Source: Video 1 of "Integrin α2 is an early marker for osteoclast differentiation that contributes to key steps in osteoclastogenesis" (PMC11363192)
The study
The authors use ER-Hoxb8 cells, conditionally immortalised mouse monocytic precursors, as a culture model of osteoclast formation. Removing estradiol and adding M-CSF and RANKL starts differentiation. They compare cells with the collagen-binding integrin α2β1 to cells in which its α2 gene (ITGA2) is knocked out by CRISPR/Cas9.

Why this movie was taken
It is the wild-type (ITGA2wt) half of a pair with a knockout movie. The genotype is taken from the file name and supplement list; no label in the frames confirms it. Cells are on collagen-I-coated glass, filmed in an IncuCyte live-cell system. Single grey transmitted-light panel, no fluorescent marker. One image every 10 min. The printed clock runs from day 0, 9:40 to day 1, 22:50 (about 37 h); the supplement gives the period as days 3.5-5 of differentiation, so the clock probably does not count from the start of differentiation. Scale bar 300 µm; field 1.70 x 1.27 mm.

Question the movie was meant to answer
How do the shape, spreading, protrusions and cell-cell contacts of wild-type precursors behave over this period, for comparison with cells lacking integrin α2?

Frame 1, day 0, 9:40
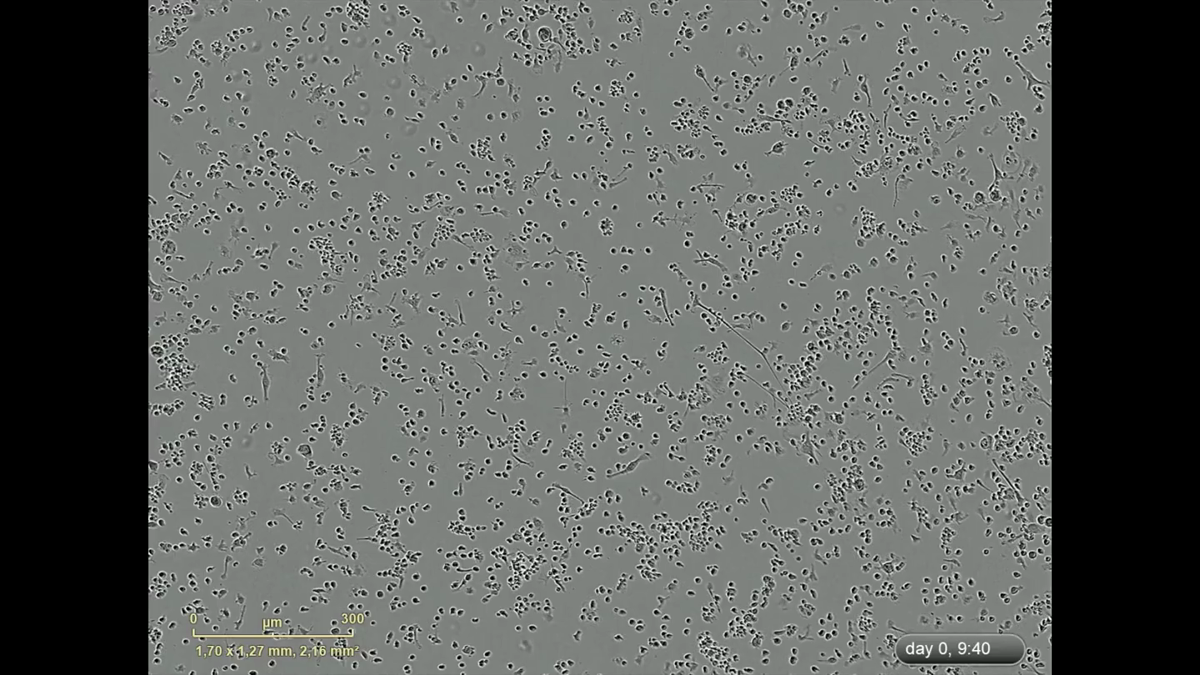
These are monocytic precursors being pushed toward the osteoclast fate. Estradiol had kept ER-Hoxb8 active and the cells dividing as immature progenitors. Without it they can mature: M-CSF supports survival, spreading and migration, while RANKL drives the NFATc1 programme that equips precursors to fuse into multinucleated, bone-resorbing cells. Fusion requires cells to crawl, meet and hold contact, so adhesion matters before any membranes merge. Integrin α2β1 binds the collagen I beneath them and can couple it to actin; the knockout comparison asks how much spreading, protrusion and contact depend on that link. Other integrins, such as αvβ3 on adsorbed serum proteins, could also contribute.

At this point the population is mixed and mostly unspread. Most cells are compact, roughly 10-15 µm across and phase-dense, so they are probably weakly attached or early in differentiation. Many touch in clusters of up to dozens, but their separate outlines show aggregation rather than fusion. A minority have engaged the substrate more fully: some are spindles near 100 µm long, some are flat and star-shaped, and a few carry thin processes of 200 µm or so. A few larger rounded bodies could be early fused cells or tight clumps; nuclei cannot be counted here.

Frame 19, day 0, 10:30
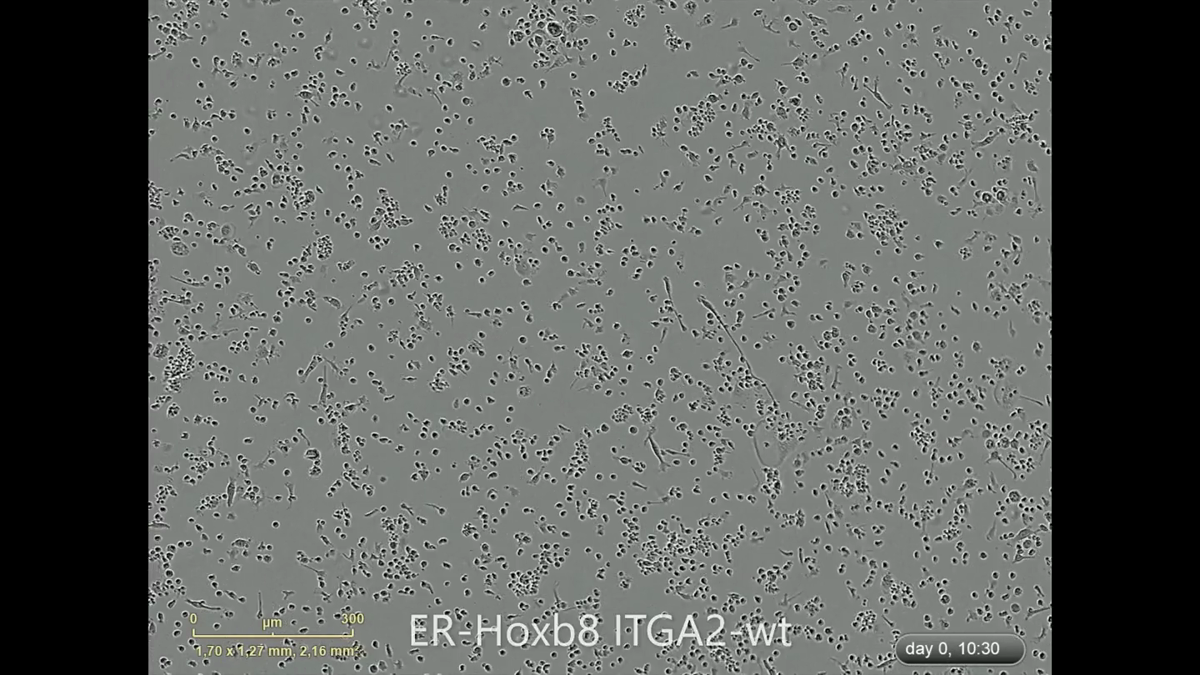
Over these 50 minutes most precursors keep searching and making contacts, with no sign of fusion, while one cell begins to spread broadly. The compact cells rearrange so much between images that few can be followed. That suits fast, weakly adherent amoeboid crawling, though some loose cells may simply drift. Small groups form and break up, while the largest aggregates keep their place but change outline as cells apparently join and leave. Their members stay separate, so contact here is reversible and does not by itself commit cells to fuse.

At the far end of the long process, a thin, smooth-edged sheet can be made out by 10:00 and is roughly 90 µm long by 10:30, as actin-driven lamellar spreading would produce. The process, kinked at first, swings sideways by several tens of micrometres along its length and straightens, while its opposite end stays put. The spreading end probably pulls it taut against a firm grip; α2β1 binding to collagen could contribute, but the movie cannot identify the receptor. One spindle below the centre broadens into a multipolar form by 10:00, then re-extends along a new axis within a few tens of micrometres of its start, so it has probably moved its dominant protrusion and released old adhesions. The on-screen label now names the cells as ITGA2 wild type.

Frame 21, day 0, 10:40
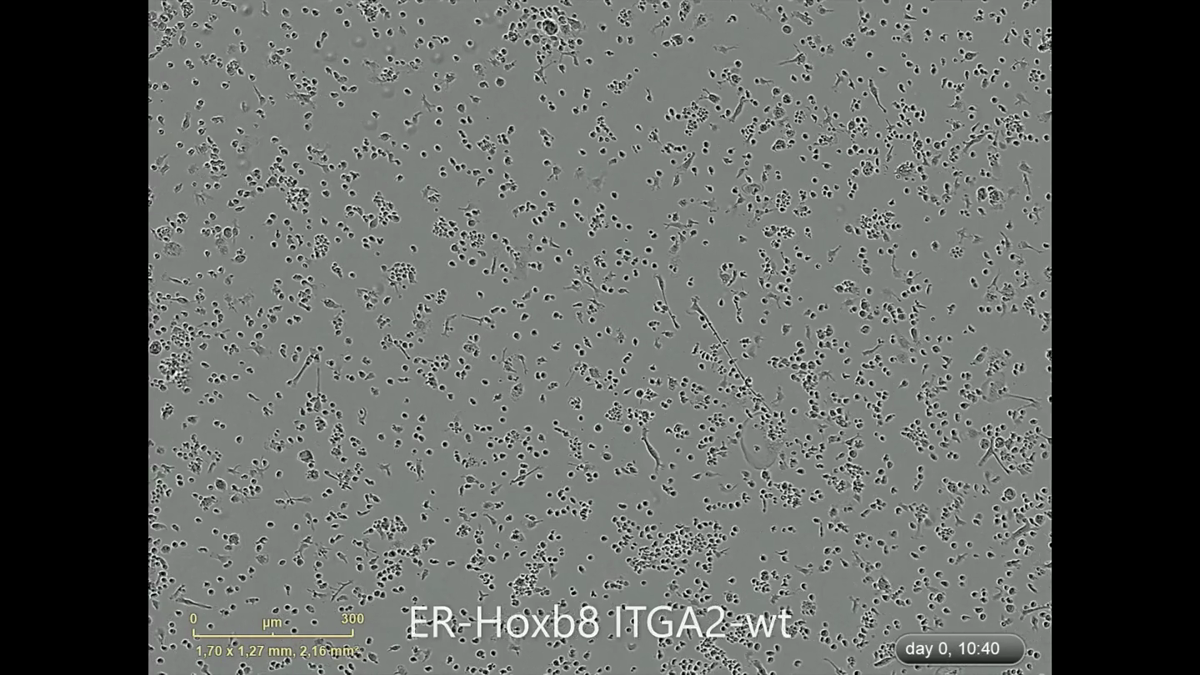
The population is still mixed and loosely associated, but one region shows the other extreme of spreading. At the far end of the long process lies a very thin, roughly 100 µm expanse with a smooth, convex edge. It was already there at 10:30, and more of its outline is exposed now that the compact cells crowding its lower side have rearranged. Branched actin pushing against the membrane could maintain such a rounded lamella. It may be a separate cell, perhaps an early osteoclast, or the spread end of the cell bearing the process; a small central body could be a nucleus or a cell lying on top, so fusion cannot be inferred.

The nearby spindle keeps its axis but no longer shows its side arm, which was either retracted or a neighbour that left. The long process persists, supporting stable anchorage. Compact cells again reshuffle, and the largest aggregate looks somewhat denser, with its members still distinct. The spread cells here share a small displacement, so it should not be read as migration.

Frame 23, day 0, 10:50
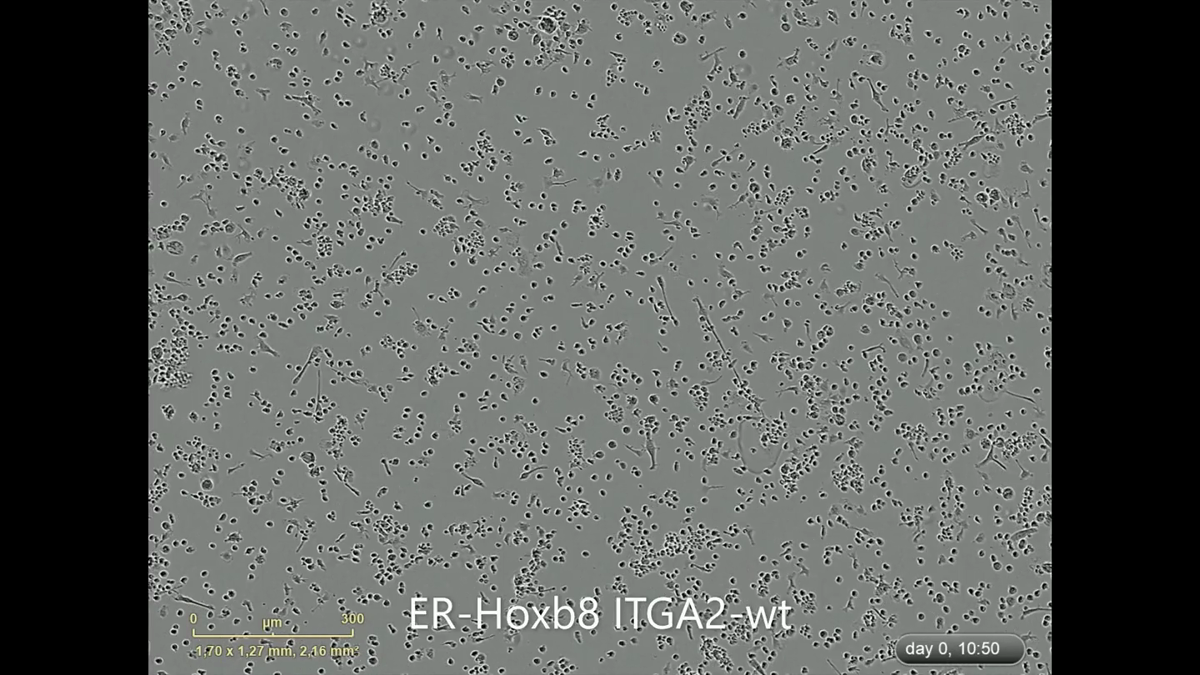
The precursors' contacts are still reversible: the largest aggregate, which looked denser at 10:40, has loosened again, with cell-free gaps opening between members that keep separate outlines. The earlier compaction was therefore a fluctuation, not a step toward fusion. Weak cell-cell adhesion that crawling cells can break, or simple drift, would explain this.

The spindle below the centre shortens from roughly 90 to 70 µm, and its body widens while a narrow lower end remains. Probably actomyosin contraction is drawing in one end as adhesions there release, so this cell remodels its grip within minutes. Compact cells now cluster at its upper end, but nothing shows that they are joining it.

The thin lamella and the long process hold their form beneath this traffic. The small central body also keeps its place within the lamella, which makes a briefly passing crawler less likely, though a nucleus and an attached cell remain indistinguishable.

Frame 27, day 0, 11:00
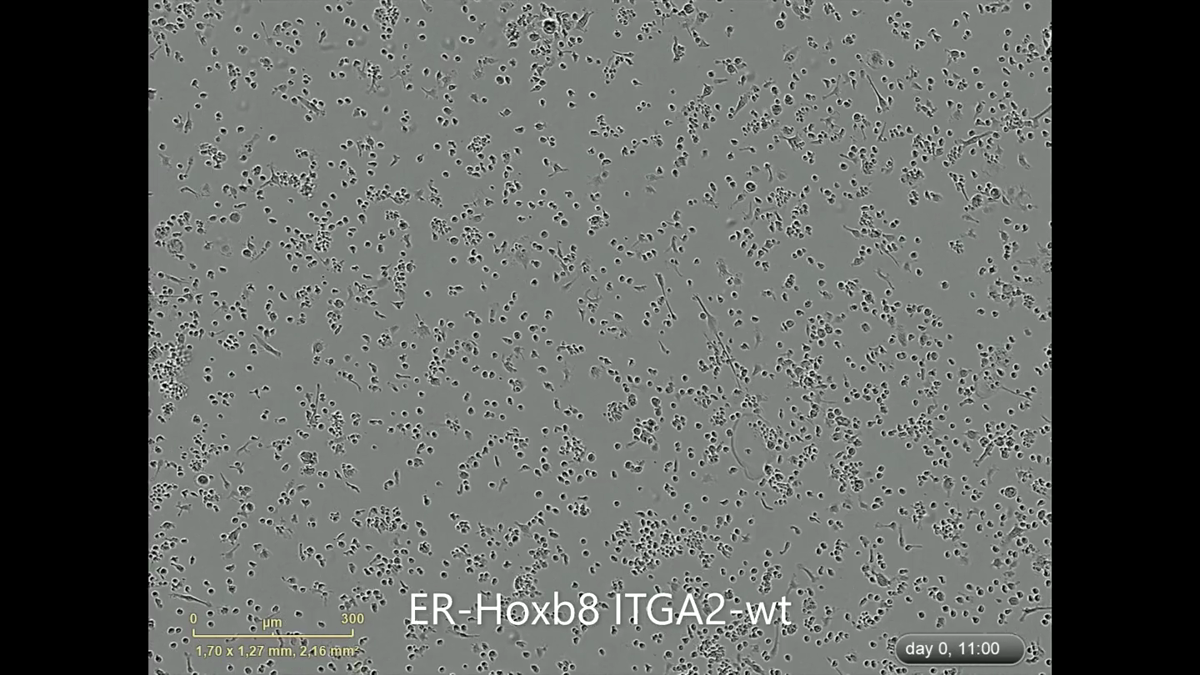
Elongation itself looks reversible in many of these precursors. The spindle below the centre, which was shortening at 10:50, can no longer be recognised. Compact cells and a small cluster now occupy its site, and two tapered cells to its left are also gone. Farther left, one of the two long arms that formed a V has vanished, while the other persists as a shorter spindle, so these were probably two neighbouring cells behaving independently. Completed contraction with release of adhesions could explain the losses within ten minutes, but the cells may have crawled away or been hidden, so rounding was not directly seen.

The long process instead persists, and with fewer compact cells over it a flat, widened region shows near its upper end. This could be a cell body, either of the cell that owns the process or of another lying along it, so it remains open whether process and lamella are one cell. The lamella's edge has advanced perhaps 10-15 µm, beyond the slight shared displacement, with its central body still in place; continued actin-driven spreading would fit. The largest aggregate remains a loose collection of distinct cells, with no sign of fusion.

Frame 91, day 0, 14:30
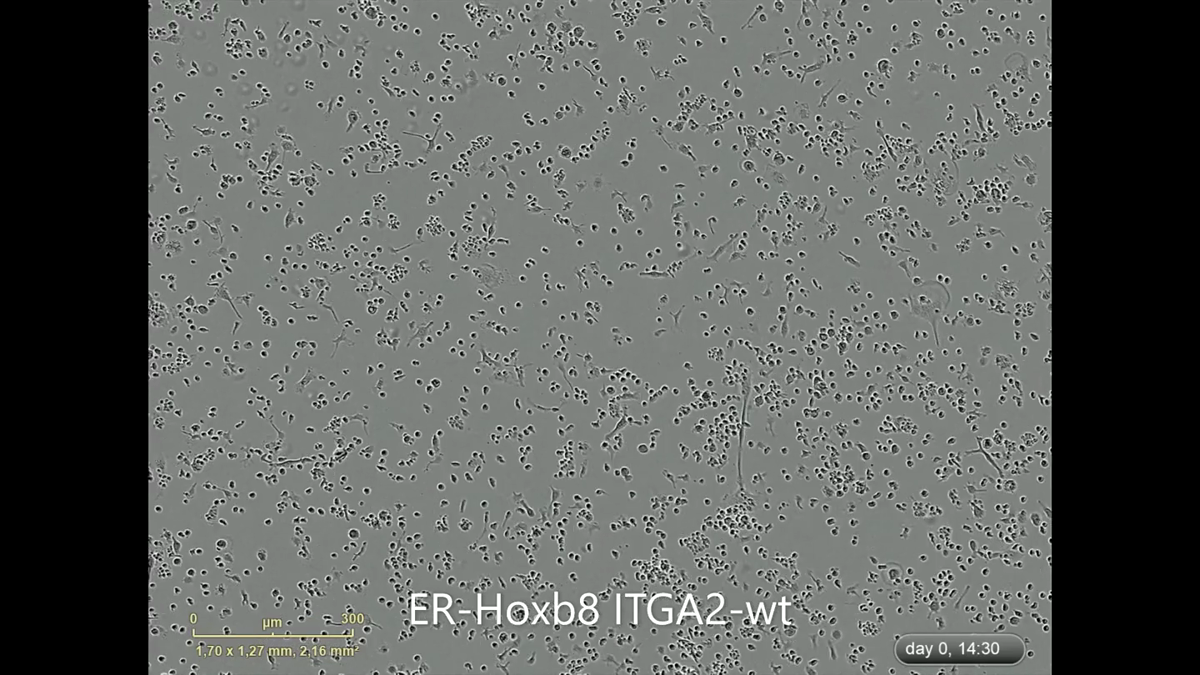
The long process and thin lamella probably belong to one polarised cell that stretches and then frees its rear. The sheet is about 100 µm across at 11:20-11:40, then narrows to about 50 µm by 12:20 while the rear end holds; the process stays continuous with it. Between 12:30 and 12:50 the rear tip moves roughly 100 µm toward the front, shortening the process from about 260 to below 200 µm, and the sheet widens again to about 70 µm by 13:40. The front advances only about 50 µm from 11:00 to 13:40. The rear then stays almost still and the process lengthens to about 220 µm. Rear anchorage, rising tension and abrupt, probably myosin-driven release would explain this cycle. The rear end also carries a small fan from about 13:40, so it may be a second protruding end or a neighbour. By 14:30 compact cells hide the lamella.

To the right, a second cell with a fan-shaped lamella travels upward by about 85 µm between 13:20 and 14:30, its tail behind it. The opposite directions rule out shared drift. α2β1 could supply the grip, but it must be released for either cell to move on. Compact cells still form loose groups, with no resolvable fusion.

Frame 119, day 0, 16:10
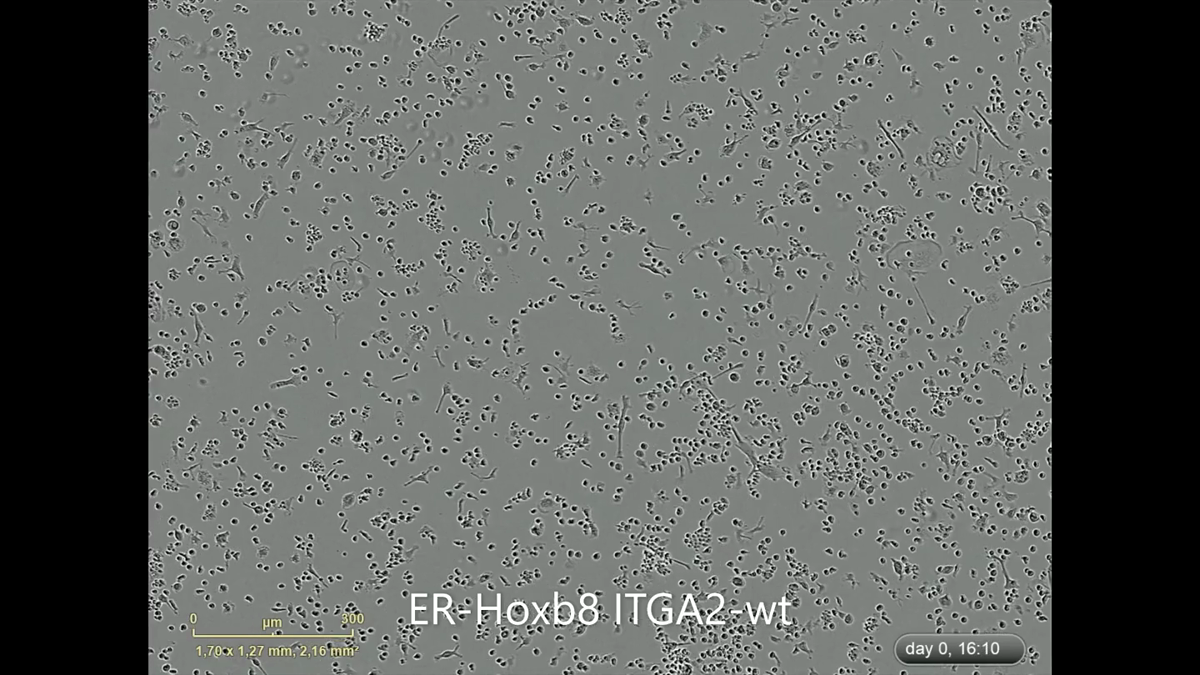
The polarised cell with the long process now steers rather than simply advancing. Its fan-shaped front emerges from among the compact cells at 14:50, still continuous with the process, which supports the one-cell reading. By 15:00 the fan is ragged, and by 15:20 it has narrowed into a tapered front pointing down and to the right. Net advance then nearly stops, while the front broadens modestly and the body tilts to the new axis. Probably Rac-driven protrusion became concentrated on one side and contraction withdrew the rest. A second rounded sheet, roughly 50 µm across, shows at the opposite end of the process at 14:50-15:00 before compact cells crowd over it. It could be a neighbour or this cell's own other end, so rear release cannot be judged.

The other fan-shaped cell keeps its heading: its front moves upward by roughly 75 µm but its tail tip by only about 40 µm, so the cell elongates. Rear adhesions therefore seem to yield more slowly than actin extends the front, possibly through α2β1-collagen bonds. The compact group below the first cell disperses, again showing reversible contact without resolvable fusion.

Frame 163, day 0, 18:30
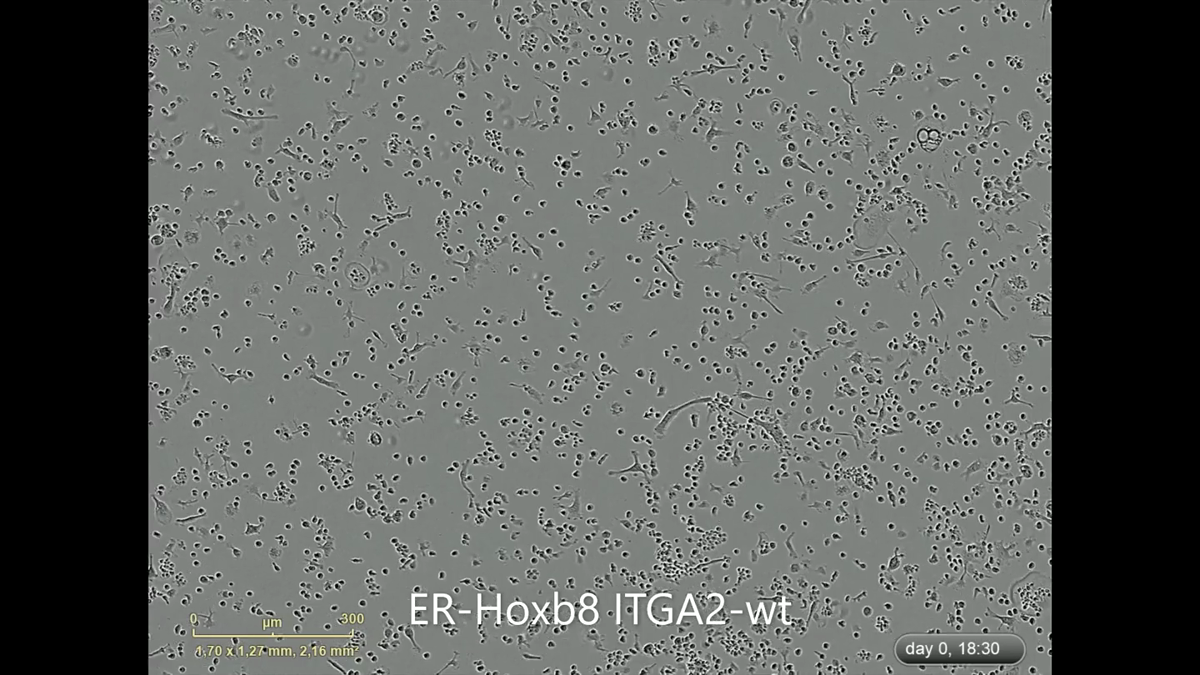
The fan-shaped cell now turns instead of running straight. Its tail tip stays almost still while its thin front swings left by about 75 µm and upward by perhaps 40 µm, stretching the cell from roughly 170 to 240 µm. Actin-driven protrusion has probably shifted to one flank while rear adhesions hold; α2β1-collagen bonds could contribute. No rear release follows yet, though small spindles lie along the tail and blur where it ends.

The other polarised cell holds its place until about 17:40, then its front end draws back by some 60-70 µm by 18:30. At the opposite end of its process a rounded sheet, visible by 16:30, narrows around 17:50 and becomes a broad curved arm by 18:10. A thin strand runs from it through the compact cells toward the process, so the arm is either a neighbour held by a link or the same cell's other end.

Above the fan-shaped cell, a flat cell with bright, rounded compartments draws in its thin margin by 16:50, spreads it again by 17:30 and retains a trace of it at 18:30, when three large, sharply outlined lobes fill its body. Enlarging or merging vacuoles would fit, and the returning margin argues that the cell is still alive.

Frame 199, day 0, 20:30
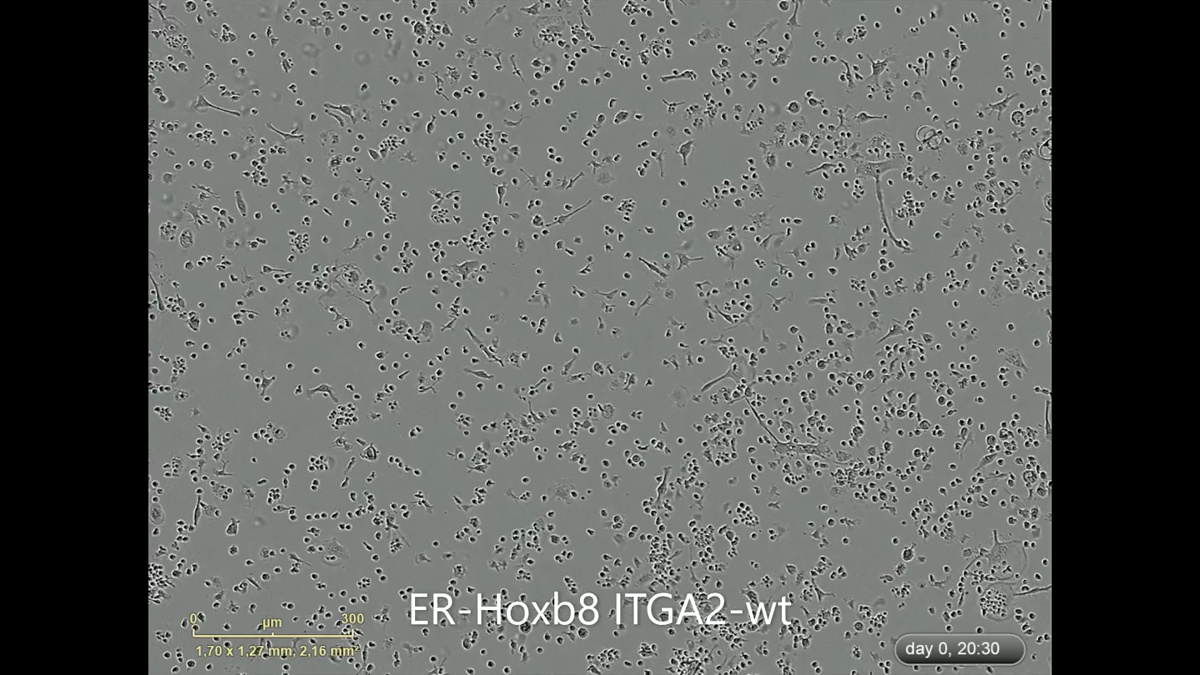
The polarised cell beside the long process has resumed its original heading. The curved arm at the opposite end collapses by 19:10, while a rounded cell sits there at 19:30 and spreads a sheet by 20:10, so that end stays active; it is probably a neighbour in contact with the process. The polarised cell's front re-spreads, forks by 19:00-19:30, then loses its side branch and extends as a flat sheet, ending roughly 100 µm ahead. Competing actin protrusions probably resolved into one. The rear creeps forward without an abrupt release.

The fan-shaped cell has carried its lamella upward by about 100 µm, drawing a thin tail behind it. Between 19:30 and 19:50 the tail's end slips forward by about 50 µm, and a small spindle stays behind where the tail had seemed to end, so rear adhesions resisted and then yielded. Above it, the cell with lobes keeps sharply outlined compartments, about 50 µm across in all, which rearrange from three to two main lobes. Persistent outlines suit membrane-bound vacuoles rather than rupture.

Near the lower right edge, a large flat cell shifts left by some 70 µm, keeping a smooth, rounded sheet and trailing a thick tail by 20:00. The packed round bodies on it resemble the compact cells around them, so they are probably cells on top rather than nuclei.

